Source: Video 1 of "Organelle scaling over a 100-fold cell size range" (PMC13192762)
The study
The authors use the polymorphic black yeast Aureobasidium pullulans, whose roughly ovoid, multinucleate cells vary widely in size, to ask how the content of several organelles relates to cell volume. In this species a cell may make one or more buds in a cell cycle, or may instead go through a "nuclear cycle", in which nuclei divide without budding.

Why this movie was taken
It is the time-lapse of the mitochondrial marker, following a single cell and its surroundings. Strain DLY25312 (EXF-150 background) expresses Cit1-GFP (cyan, mitochondria) and cytosolic 3xmCherry (magenta, fills the cell and is used to measure its volume). Nuclei are not labelled. Cells were mounted at low density under an agarose pad of complete synthetic medium with 2% glucose, at 20–22°C, with no drug treatment. Single panel; each frame is a maximum intensity projection of a spinning-disk confocal stack (17 slices, 0.7 µm apart), one every 10 min, with the clock running from 0 to 800 min. Scale bar 5 µm.

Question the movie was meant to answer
How do the amount and arrangement of mitochondria in a cell relate to its volume and to its cell cycle over time?

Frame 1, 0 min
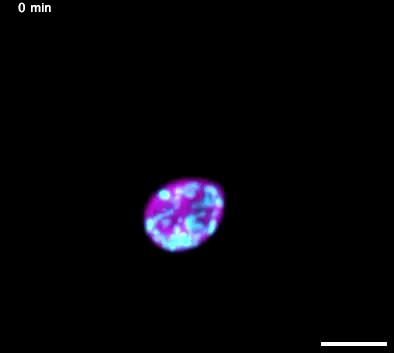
This is a single, unbudded *Aureobasidium pullulans* yeast cell, alone in this field on fresh glucose medium. Cytosolic 3xmCherry fills the cell and reports its volume. Cit1-GFP, a citrate synthase fusion, marks the mitochondrial matrix, where the enzyme feeds acetyl-CoA into the TCA cycle. Mitochondria cannot be made from scratch: they grow by importing proteins and lipids and copying their DNA, while fusion and fission reshape them. In budding yeasts, they are carried into buds along actin cables. The movie asks whether mitochondrial content tracks volume continuously or rises in steps with the cell cycle, and how it is shared when a mother makes one or several buds.

At present the cell is a smooth ovoid about 6.7 by 5.3 µm, with no visible bud. Its mitochondria form tubules and bright clumps, many apparently along the cortex, with a dense mass at one side and sparser strands elsewhere; projection stacks different depths, so I can't tell overlapping tubules from a truly connected network. The dimmer mCherry patches may be vacuoles or a nucleus, since both can exclude this marker. Being unbudded could mean the cell is growing before budding or is in a nuclear cycle; without a nuclear marker, this frame cannot distinguish them.

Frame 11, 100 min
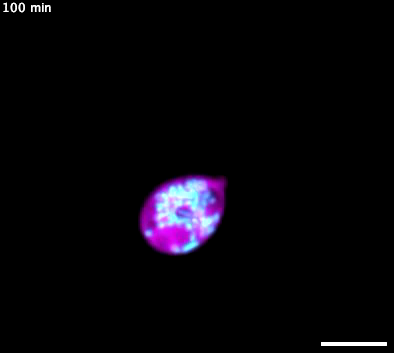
The cell grows slowly, its projected area rising by about 11%, and pushes out one tiny wall projection. The pole that was still smooth at 70 min forms a small point by 80 min, and by 100 min it carries a distinct nub filled with 3xmCherry. In other budding yeasts, Cdc42 at one cortical site organises actin cables and directs secretion there, so wall and membrane are added locally; a weak or early version of that may be acting here. The nub could be a bud starting, but so far it is too small to show that the cell has entered a budding cycle.

Its mitochondria rearrange faster than the 10-min sampling can follow. They gather into thick central masses at 20–30 min, spread into finer tubules and spots by 50–80 min, then form a dense mesh around a dim pocket, perhaps a vacuole or the nucleus. Transport, fusion and fission could all contribute, but projected tubules can't show which. The nub contains no resolvable Cit1-GFP, so cytosol has entered it before visible mitochondria.

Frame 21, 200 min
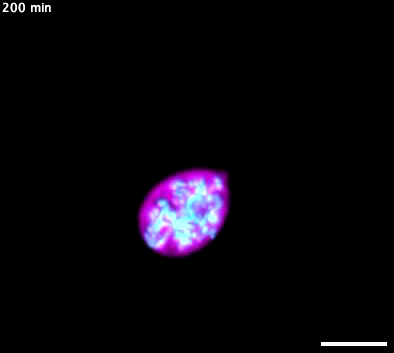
The cell is growing over its whole body rather than through a bud. It becomes visibly broader and longer, with a projected area about 17% larger, while the nub stays a faint, tiny point without resolvable Cit1-GFP. The nub could be a stalled or abandoned bud site, a very slow bud, or a small wall projection. Enlargement without bud growth also suits a nuclear cycle, in which this species enlarges without budding or cytokinesis (PMC13131616), or a long pre-budding phase; unlabelled nuclei leave that open.

The mitochondria move through this enlarging cytoplasm. Until 130 min they leave a cytosol-rich area near the pole opposite the nub largely empty; they move into it by 150 min and reach that end by 170. At 160 min they draw off the cortex almost all round, then touch it again 10 min later. One round mCherry-dim zone lies near the centre until 150 min, but two can be made out by about 200; they may be nuclei after a division, though vacuoles could look similar. Redistribution along the cytoskeleton probably explains most of the movement, with growth by import adding to it; wider coverage in a projection does not by itself prove more mitochondrial mass.

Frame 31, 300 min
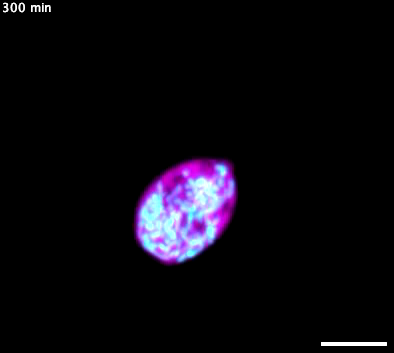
The cell is still growing as a single, unbudded body, and faster than before: its projected area rises by roughly 30%, against about 17% in the previous 100 min. Turgor-driven expansion with new wall laid down over much of the surface probably explains this. The end opposite the nub looks blunter and more angular at 250–290 min, then softens, so growth may be locally uneven, but no bud emerges. The nub stays tiny and is partly absorbed into the broadening pole, which argues against even a very slow bud.

The mitochondria keep pace in coverage. They shift between thick masses around dim pockets (220 min), finer tubules (230 min), long strands (260 min) and a dense mesh filling the far half by 300 min, while one flank remains sparse. Bright Cit1-GFP now lies just beneath the nub. Continued dense occupancy of a larger cell suggests that mitochondria are being added without waiting for budding, though only summed three-dimensional signal could confirm that. Two round mCherry-dim zones at 280–290 min would fit two nuclei, but vacuoles could look alike, so a nuclear cycle remains only possible.

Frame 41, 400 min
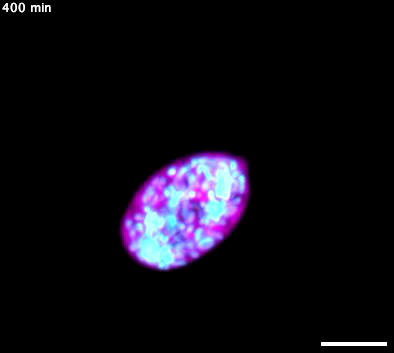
The cell keeps growing without a bud, now mainly by lengthening: it goes from about 9.2 to 11.2 µm long while widening only from 6.6 to 7.3 µm, so its projected area rises by roughly a third. The old nub remains only a pointed corner, so wall is probably being added along the body or near both poles rather than at a bud site. Growth with no bud fits a nuclear cycle or a long pre-budding phase, still unresolved without a nuclear marker.

The mitochondria withdraw from both poles and most of the cortex at 320–330 min, leaving caps of cytosol. They refill the pole opposite the nub by 340 min and approach both ends by 350, although the nub pole thins again at 360–370 before both are occupied by 400. The cell had drawn its mitochondria off the cortex in the same way at 160 min, so this may mark a repeated stage such as nuclear division, but that is a guess. Because coverage falls while the cell grows, then recovers within 20 min, it reflects transport as much as mitochondrial mass. By 400 min many look like short rods and dots beside dense masses near each end. Fission may contribute, but tubules seen end-on would look similar.

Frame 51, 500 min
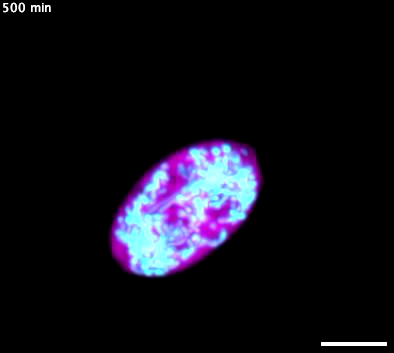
The cell is still growing without a bud, and still mostly by lengthening: it goes from about 11.2 to 13.3 µm while widening only from 7.3 to 7.9 µm, so projected area rises by about 30%. By 500 min the pole opposite the nub has a flattened, angular corner filled with cytosol. This could be local wall growth at a forming bud site, though the same end looked angular at 250–290 min and softened again without budding.

The mitochondria alternate between gathering and spreading. Dense masses near both ends at 420 min loosen into short rods and tubules that cover most of the cell by 460–470 min. They then gather again: by 490 min the middle has thinned between two masses, and by 500 min these are large and joined by straight strands along the long axis. Such alignment suggests transport along cytoskeletal cables, though which kind is a guess. Despite these rearrangements, Cit1-GFP remains abundant in the larger cell, consistent with mitochondrial addition during unbudded growth.

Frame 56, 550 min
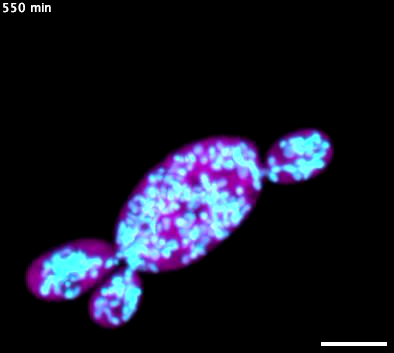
The cell commits to budding, and makes three buds almost at once. By 510 min two small buds emerge at the flattened corner, which was probably a bud site forming, and one at the opposite end, beside the old nub rather than from it. Body growth stops as the buds swell to about 5–7 µm long by 550 min, so secretion and wall synthesis have probably been redirected to them. Bud growth in this species depends on F-actin, whose cables run from the mother into each bud (PMC12247967).

Cytosolic 3xmCherry fills each bud before mitochondria arrive. At 520 min Cit1-GFP tubules enter the largest bud and a strand reaches toward the one at the far end; by 530 min all three contain mitochondria. This 10–20 min lag matches the 11 min average measured in other cells (PMC13131616). The mother's dense end masses feed the necks, then disperse into short rods and dots by 550 min. This fits delivery of existing mitochondria, probably along the same actin cables, with possible fission. The early gathering at both ends may have prepared for this. Nuclear inheritance remains unseen.

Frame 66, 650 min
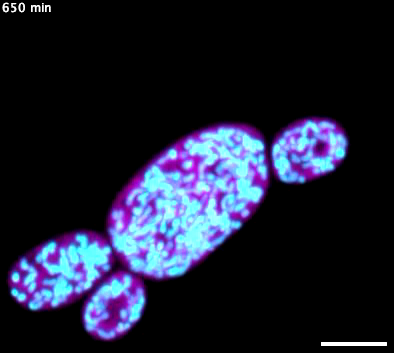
The mother and her three buds have probably completed cytokinesis and returned to growing as separate cells. At 550 min Cit1-GFP still ran through the necks, but by 560 min it is gone there and dark gaps begin to separate the cytosolic 3xmCherry of mother and daughters, about 50 min after the buds appeared. Septation is the likely cause, though a closed neck cannot be proven without a membrane or septum marker. The daughters stay alongside the mother, and no new bud appears.

Growth now resumes in the mother, which broadens from about 7.7 to 8.7 µm and gains roughly 20% in projected area, and in the daughters at a similar or slightly lower proportional rate, so growth is again spread over whole cells.

The mother's mitochondria pull away from the cortex at 560–570 min, much as they did at 160 and 330 min without a bud; this withdrawal may therefore accompany the end of a division cycle. They shift to one side at 580, spread almost evenly by 620, clump at 630 and spread again by 650. The daughters' mitochondria often encircle a dim zone, perhaps a nucleus or vacuole, and fill the neck ends left empty at 570 min. All four cells keep dense mitochondria, so inheritance neither visibly depleted the mother nor left a daughter without them.

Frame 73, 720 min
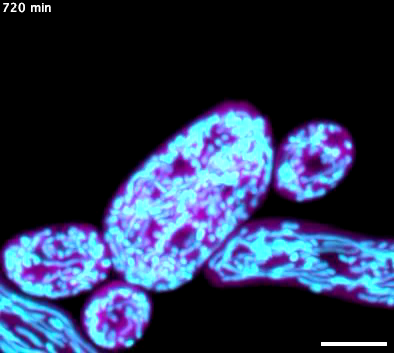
The mother and daughters keep growing separately, with no clear new bud. The single daughter swells and rounds up, gaining about a quarter in projected area, so small cells are growing at least as fast in proportion as the mother. The mother lengthens from about 14.5 to 16 µm, and from 700 min its pole near the single daughter bulges into a cytosol-rich cap, with dense mitochondria behind it at 710 min. A similar corner preceded the first buds, so this may be a new bud site, but that is a guess.

Elongated cells also enter from outside, one by 690 min and another by 710 min, so not every cell here descends from the founder. The tip of the second advances about 10 µm in 10 min to reach the mother, probably too fast for growth alone; pushing by a crowded colony is likelier. The single daughter is displaced by about 1 µm in the same interval, while the outer daughter at the other end stays in place.

The neighbours' mitochondria form long parallel strands, whereas the mother's are mostly short rods and tubules around several pockets. Cell shape or cytoskeletal organisation may set this arrangement. Mitochondria stay dense in all the cells, regardless of size.

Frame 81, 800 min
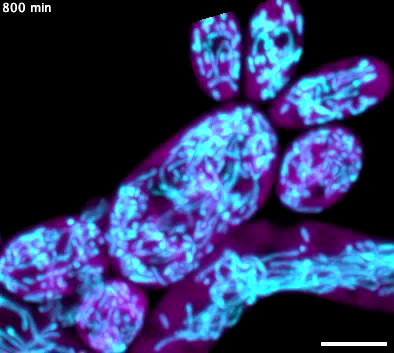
The mother makes a second multiple-bud cycle, confirming the cytosol-rich cap as a bud site. By 730 min three tiny buds emerge together at that pole, unlike the two-ended first round, and reach about 7–10 µm long by 790 min. The mother barely enlarges, again suggesting that growth is redirected to buds.

Cytosolic 3xmCherry enters first, while dense Cit1-GFP gathers behind the bud sites. By 740 min mitochondria have entered all three buds, with strands still crossing two necks at 750, consistent with active transport. Thin connections persist at 770 min but are gone by 780, when dark gaps suggest septation, about 50 min after emergence, as in the first round. The mother's mitochondria then pull in from both poles, leave the budding pole empty at 780–790 min and refill it by 800, repeating the withdrawal that followed the first buds.

Budding recurs after roughly 220 min. The founder's 510 unbudded minutes could therefore hold one or two full cycles without buds, rather than one slow cycle set by small size; unlabelled nuclei leave this open. Mother and buds keep abundant mitochondria, consistent with volume-matched content, though projections cannot measure it. Blurred mitochondria beside the older daughters could be their buds or overlapping neighbours.

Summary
*A. pullulans* mitochondria must enlarge from existing ones and be handed to each bud. Here, one founder grew for about 510 min without productive budding, lengthening from about 6.7 to 13.3 µm; a nub present by 80–100 min never became a bud. Meanwhile Cit1-GFP mitochondria repeatedly gathered and spread, and remained abundant throughout the enlarging cytoplasm. By 510 min three buds emerged, two at one end and one at the other, and growth shifted from mother to buds. Cytosolic 3xmCherry filled the buds first and mitochondria entered by 520–530 min, probably along the actin cables that drive bud growth in this species (PMC12247967, PMC13131616). By 560–570 min mother and daughters had probably separated, and all four resumed growth with dense mitochondria. The mother budded again by 730 min, making three buds at one pole; mitochondria occupied them by 740–750, and dark gaps separated them by 780. The authors describe this cell as switching between budding and nuclear cycles, so the long unbudded growth probably included nuclear division, but nuclei were unlabelled and the movie does not show it directly.

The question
The movie answers this partly. For amount, projected Cit1-GFP signal rises about fourfold between 0 and 500 min, while volume estimated from the cell outline rises about 4.4-fold, and daughters and mother are all well filled at 650 and 800. This supports mitochondrial content rising with volume during unbudded growth, without waiting for a bud, and being shared at budding. Proportionality is unproven, because maximum projections with partly saturated signal do not measure content; summed three-dimensional signal against volume would.

Arrangement changes with budding: mitochondria gather toward bud sites (500, 710 min), enter buds (520–530, 740), leave the cortex or poles as buds separate (560–570, 780–790) and spread again in the mother. However, similar gathering at 420 min preceded no immediate bud, so gathering does not by itself mark cycle stage.

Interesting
1. Mitochondria drew off the cortex and poles at about 160 and 330 min without budding, and again at 570 and 780 min just after buds separated. The spacing, about 170–240 min, is close to the 220 min between budding rounds, so the early withdrawals could mark the ends of two nuclear cycles; cytoskeletal drift is the alternative. The withdrawals are clear; their cause is a guess. Adding a histone marker and imaging every minute would test it.

2. The mother budded from both ends first, then made all three second-round buds at one end, and the early nub never grew. Polarity sites may compete, with previous sites inhibited or remembered. The pattern is clear, but from one lineage. Imaging Cdc42 activity and septins over several cycles, in many cells, would test this.

3. At 800 min the elongated neighbour carries long, parallel mitochondrial strands beside broad mitochondria-free cytosol, whereas the mother has shorter, multidirectional tubules and rods. Cell shape may align cytoskeletal tracks, or these cells may differ in fusion and fission. The contrast is fairly certain; the mechanism is not. Disrupting actin or microtubules separately, confining ovoid cells in narrow channels, and deleting fission genes would separate these.

